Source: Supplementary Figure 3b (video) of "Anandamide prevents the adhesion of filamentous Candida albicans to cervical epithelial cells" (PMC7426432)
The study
The authors expose the fungus Candida albicans, which can switch from a round yeast form to filamentous hyphae at 37 °C, to the endocannabinoid anandamide (AEA) and related lipids, and examine its form, its attachment to human epithelial cells and to plastic, and its gene expression.

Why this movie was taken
It is the AEA-treated half of a pair; the other movie (3a) is the untreated control. Strain SC5314 with GFP integrated at the ENO1 locus (green, marks the fungal cells) was taken in yeast form and kept 4 h at 37 °C in RPMI medium to form hyphae, then filmed at 37 °C in a chambered coverslip with 125 µg/ml AEA. No epithelial cells are described in this assay. Single panel, spinning disk microscope, ×20 objective, an image every 5 min for 3 h; printed clock 0 to 180 min. For the matching still figure, time 0 is 30 min after adding AEA; presumably the same here. Scale bar 50 µm.

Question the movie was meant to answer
What do already formed hyphae do over 3 h in the presence of AEA?

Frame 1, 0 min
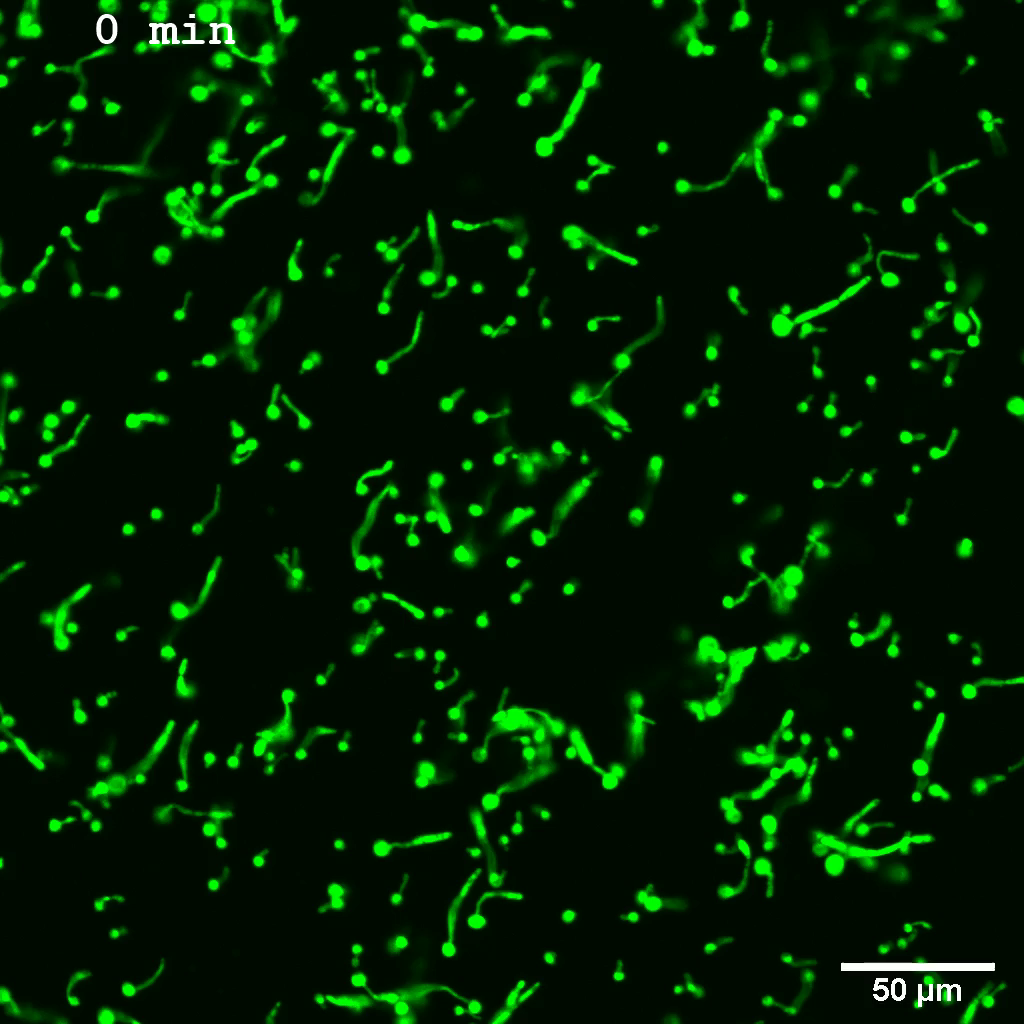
Candida albicans cells are caught here partway through the switch from yeast to filament, with most round mother cells carrying a single outgrowth. In this fungus, warmth and media such as RPMI are known to activate Ras1-cAMP-PKA signalling and regulators such as Efg1. Cdc42 and actin cables then focus secretion on one point, where vesicles gathered at the Spitzenkörper supply new membrane and wall, so the filament lengthens at its tip. The GFP at ENO1, a glycolytic enzyme gene, fills the cell bodies and filaments; it outlines the fungus but does not report hyphal identity.

After 4 h of induction and probably 30 min in AEA, the population is uneven. Some filaments reach about 25-35 µm, many cells bear only stubs of 5-10 µm, and a few look round, though tubes rising out of focus would be shortened or hidden. Dim gaps along some filaments are probably vacuoles or septa, which exclude cytoplasmic GFP. The short tubes could reflect late germination or early slowing by AEA; one frame cannot separate these.

The experiment asks whether existing tips keep extending and branching under AEA, stall, revert to yeast-like budding, or lose viability or attachment. Growth would show as longer filaments and a denser mesh.

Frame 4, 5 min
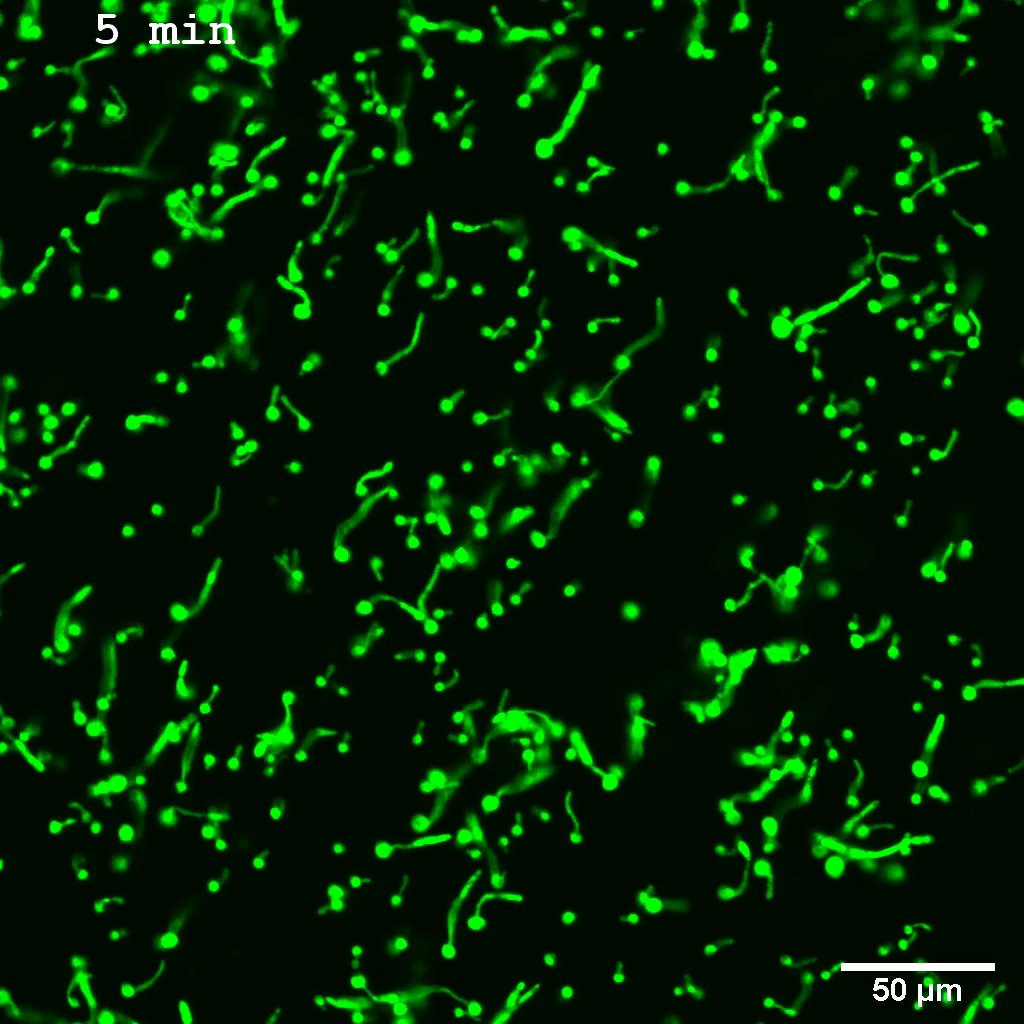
The population near the surface grows by arrival rather than by growth. Dozens of C. albicans cells, some already carrying 15-30 µm filaments, now lie where there were none 5 min ago. Hyphal tips in other work extend at roughly 0.2-0.4 µm/min, so one interval would add only 1-2 µm. These cells were therefore probably filamented beforehand and sank from the medium into the focal plane.

Cells that can be matched mostly hold their place and shape, including the long filaments, and none has clearly lengthened. That does not yet show that AEA has arrested the tips, because so small a gain would be hard to resolve here. A few filaments have shifted, swung or left the plane, so part of the population is probably still loosely held, with adhesins not yet anchoring it firmly.

My earlier note counted a denser mesh as a sign of growth; settling alone can produce it, so only the length of individually followed filaments will tell.

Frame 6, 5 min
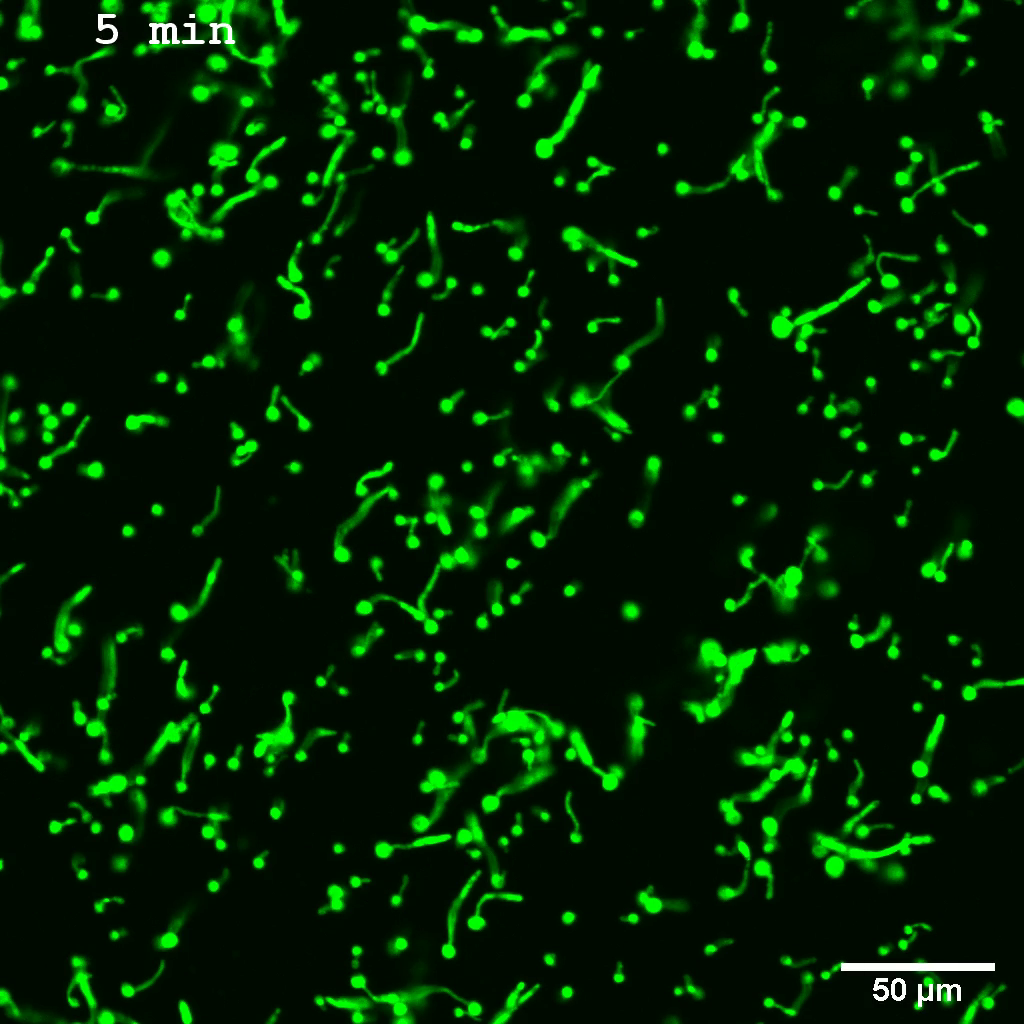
The fungus has had no time to do anything here: the printed clock still reads 5 min, and every C. albicans cell, filament and out-of-focus tube matches the previous view, so this is the same time point shown again. The stillness therefore says nothing about whether AEA has stalled the hyphal tips or whether the cells have become firmly attached, and the readings from the last note stand unchanged.

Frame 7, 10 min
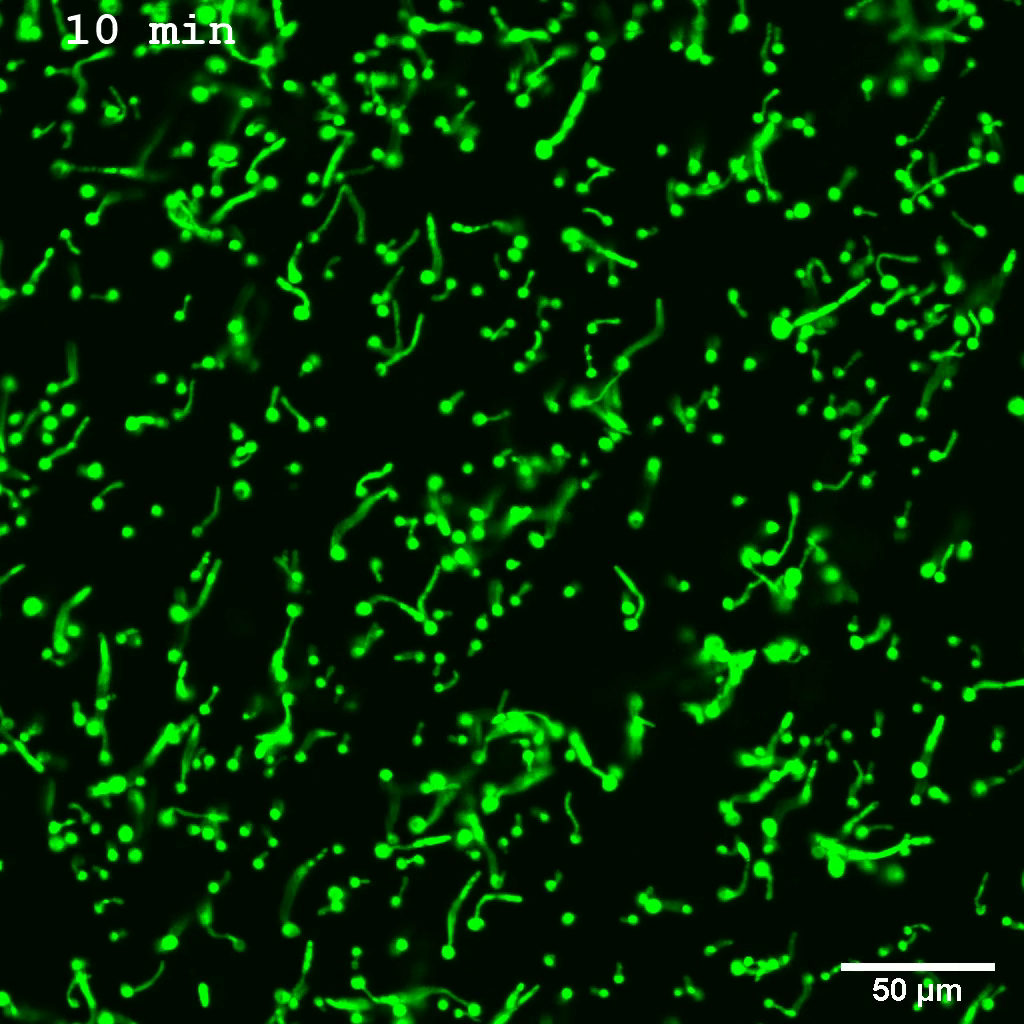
Settling still dominates: more C. albicans cells have reached the surface layer, both round cells and ready-made filaments up to about 20 µm long, far more than a tip could build in 5 min. Several arrivals have a sharp mother cell and a filament fading out of focus, so they probably lie tilted, with the rounded body at the imaged plane.

Tip growth is what seems to be missing. The sharpest, flattest hyphae, including the long septate-looking one and its curved neighbour, keep the same base, bends and tip to within roughly 1 µm. Growth near 0.4 µm/min should have been just detectable, so these tips are probably slow or paused; slower extension remains possible, and AEA cannot be blamed without the control.

Most cells already down have held position, consistent with contact or early adhesion, although a few filaments have swung or blurred, so some are still loosely held.

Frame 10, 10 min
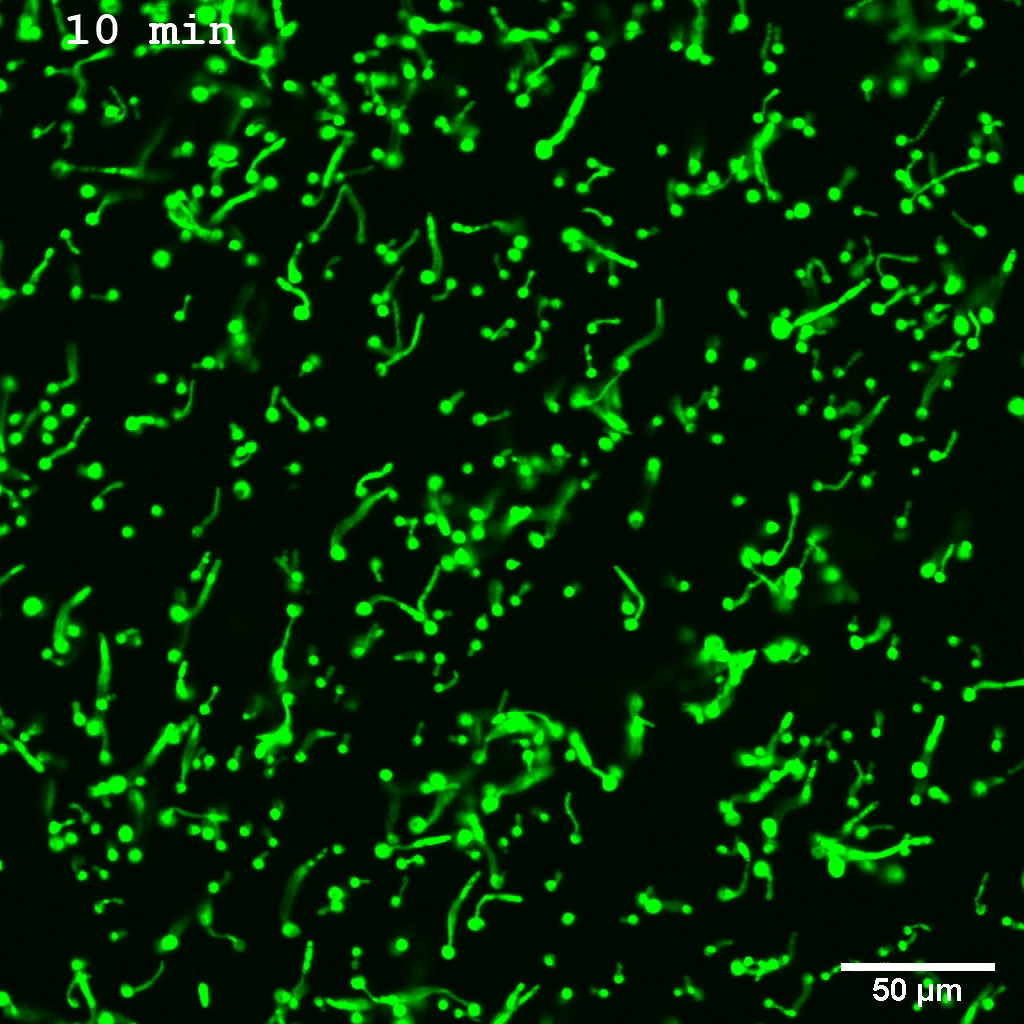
No biological time has passed for the fungus: the printed clock still reads 10 min, and every C. albicans mother cell, filament and tilted, out-of-focus tube, including those in the tangled clumps, sits exactly as before, so this is the same time point held on screen. Even the most loosely held filaments, which swung or blurred between real time points, are unmoved here, as expected if nothing new was recorded.

The stillness therefore adds no evidence that AEA has paused the hyphal tips or that adhesins have anchored the cells. The tentative reading of slow or paused tips still rests on two 5-min intervals, in which normal growth would have added only a few micrometres in total. Following the same flat hyphae over later time points will test it.

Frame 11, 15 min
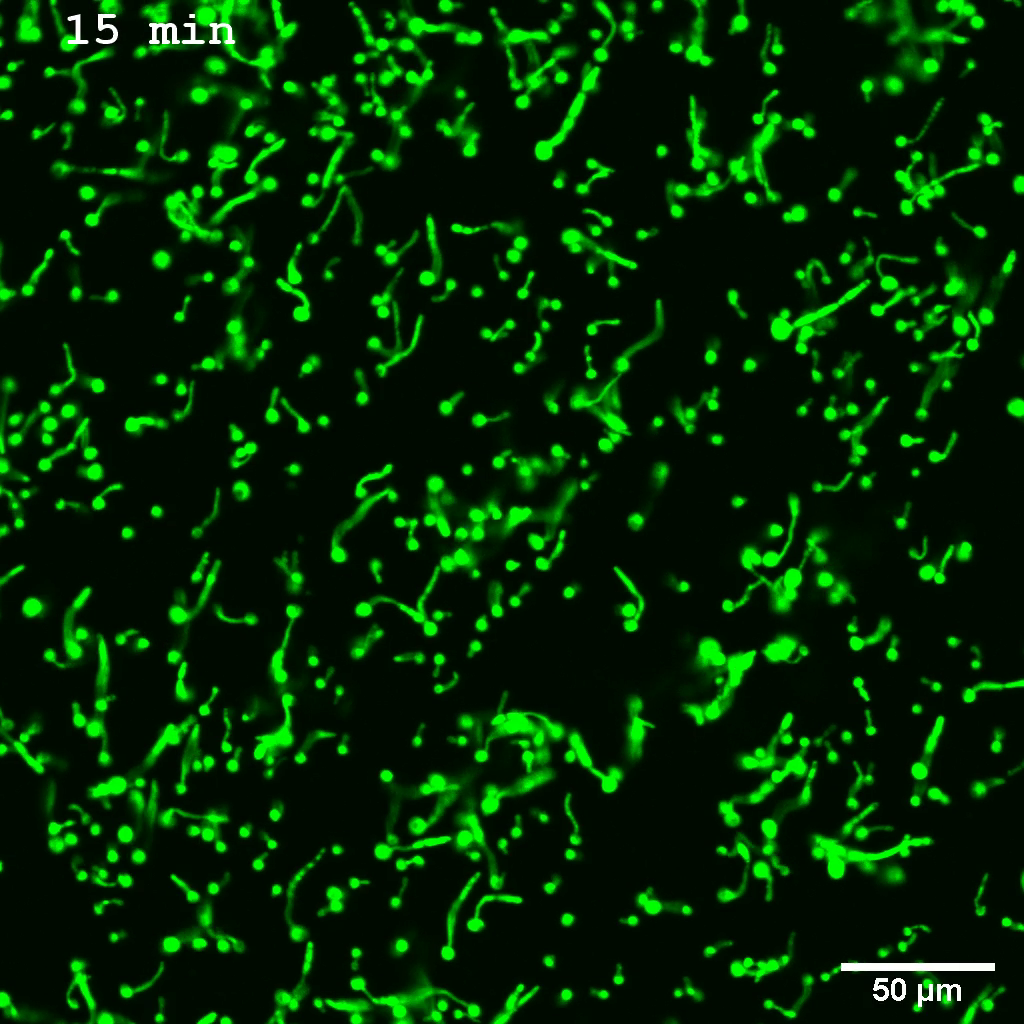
The C. albicans population is still settling, with few signs of building new filament. Several more mother cells have arrived with slender tubes of about 10-20 µm already formed, too long to have grown in 5 min.

Cells already down are also lying flatter. One long, blurred hypha has come into focus along its length, resolving into beads of GFP separated by dim gaps, probably vacuoles or septa. Another has swung its mother cell about 4 µm while its far end stayed put, as if held there, and a third has partly left the plane. Attachment therefore remains incomplete and may be local, though gravity and contact could hold cells without adhesins.

The flat, isolated hyphae again keep their tips to within about 1 µm. Across three intervals, typical extension should have added 3-6 µm, so slow or paused growth is now better supported. Whether AEA causes this still needs the control.

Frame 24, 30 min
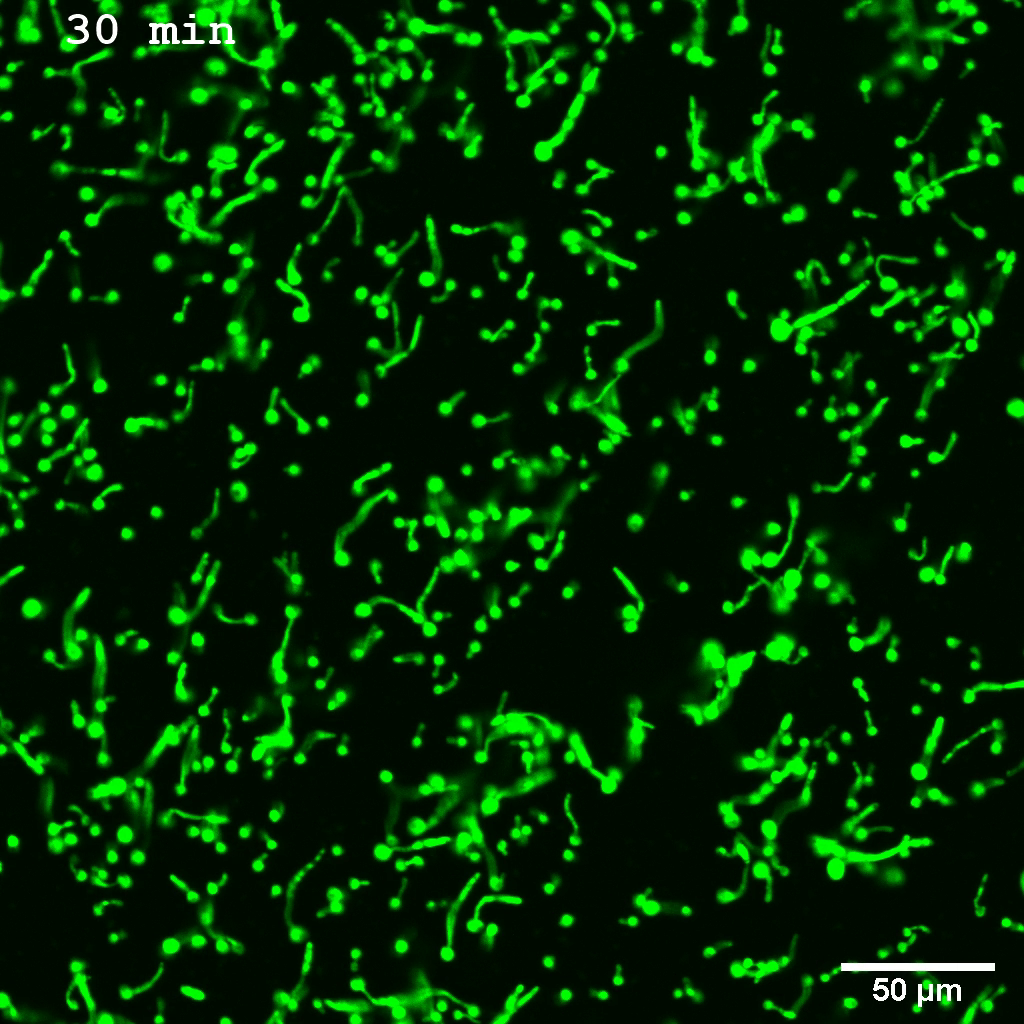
The C. albicans filaments are now holding their length over an interval long enough to count. Ordinary tip extension should have added about 3-6 µm in 15 min and 6-12 µm since the start, yet the flat, isolated hyphae keep the same tips, bends and beaded GFP pattern to within about 1 µm. I see no clear new branches, and round cells that can be followed have not put out clear tubes. The strong case is now for near-arrest of these tips. Vesicle delivery at the tip has probably slowed, perhaps because AEA disturbs the membrane or its signalling, but crowding, nutrients or light exposure could also contribute.

The cells retain their GFP, which argues against widespread lysis, though not against loss of viability.

Settling has also slowed: only scattered cells and a few ready-made filaments arrive, including a segmented one about 20 µm long. Most cells stay put while a few shift or leave, so contact is fairly stable, whether through adhesins or simple resting.

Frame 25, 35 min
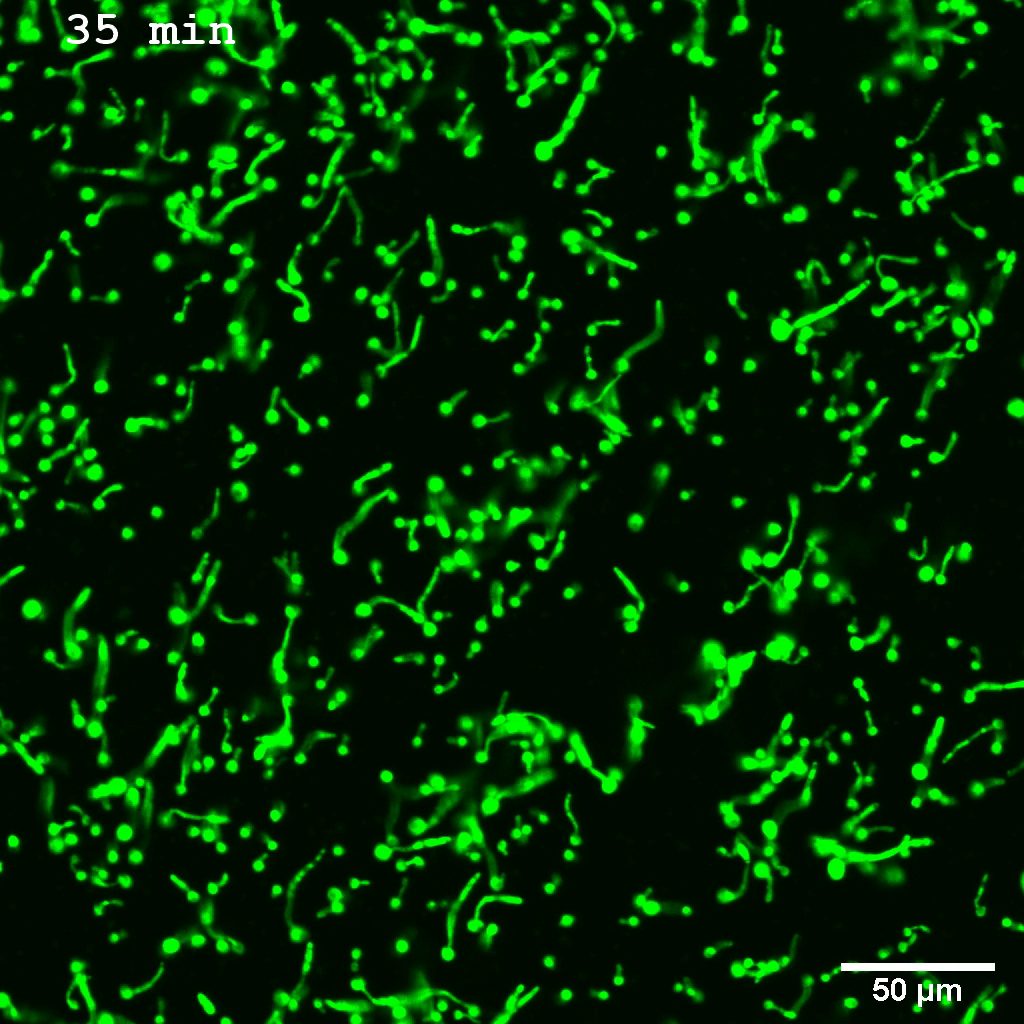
The C. albicans hyphae remain nearly arrested, and most of the cells are resting stably. The beaded, segmented hypha, its curved neighbours and the filament pair meeting at a mother cell keep their tips, bends and dim gaps to within about 1 µm. This interval alone adds little, but over 35 min typical extension should have added roughly 7-14 µm, so the cumulative case for stalled tips is slightly stronger. No new branch or bud can be distinguished from a tube tilting into focus.

What motion remains is passive. One long hypha has swung its upper part by 1-2 µm, an elongated cell near the lower edge has shifted about 5 µm, and a few small cells and short tubes have come into view or become clearer. Most neighbours did not move, so these cells are probably just less firmly held. GFP persists in the filaments, so the stalled cells have not lysed, although whether they remain metabolically active is unknown.

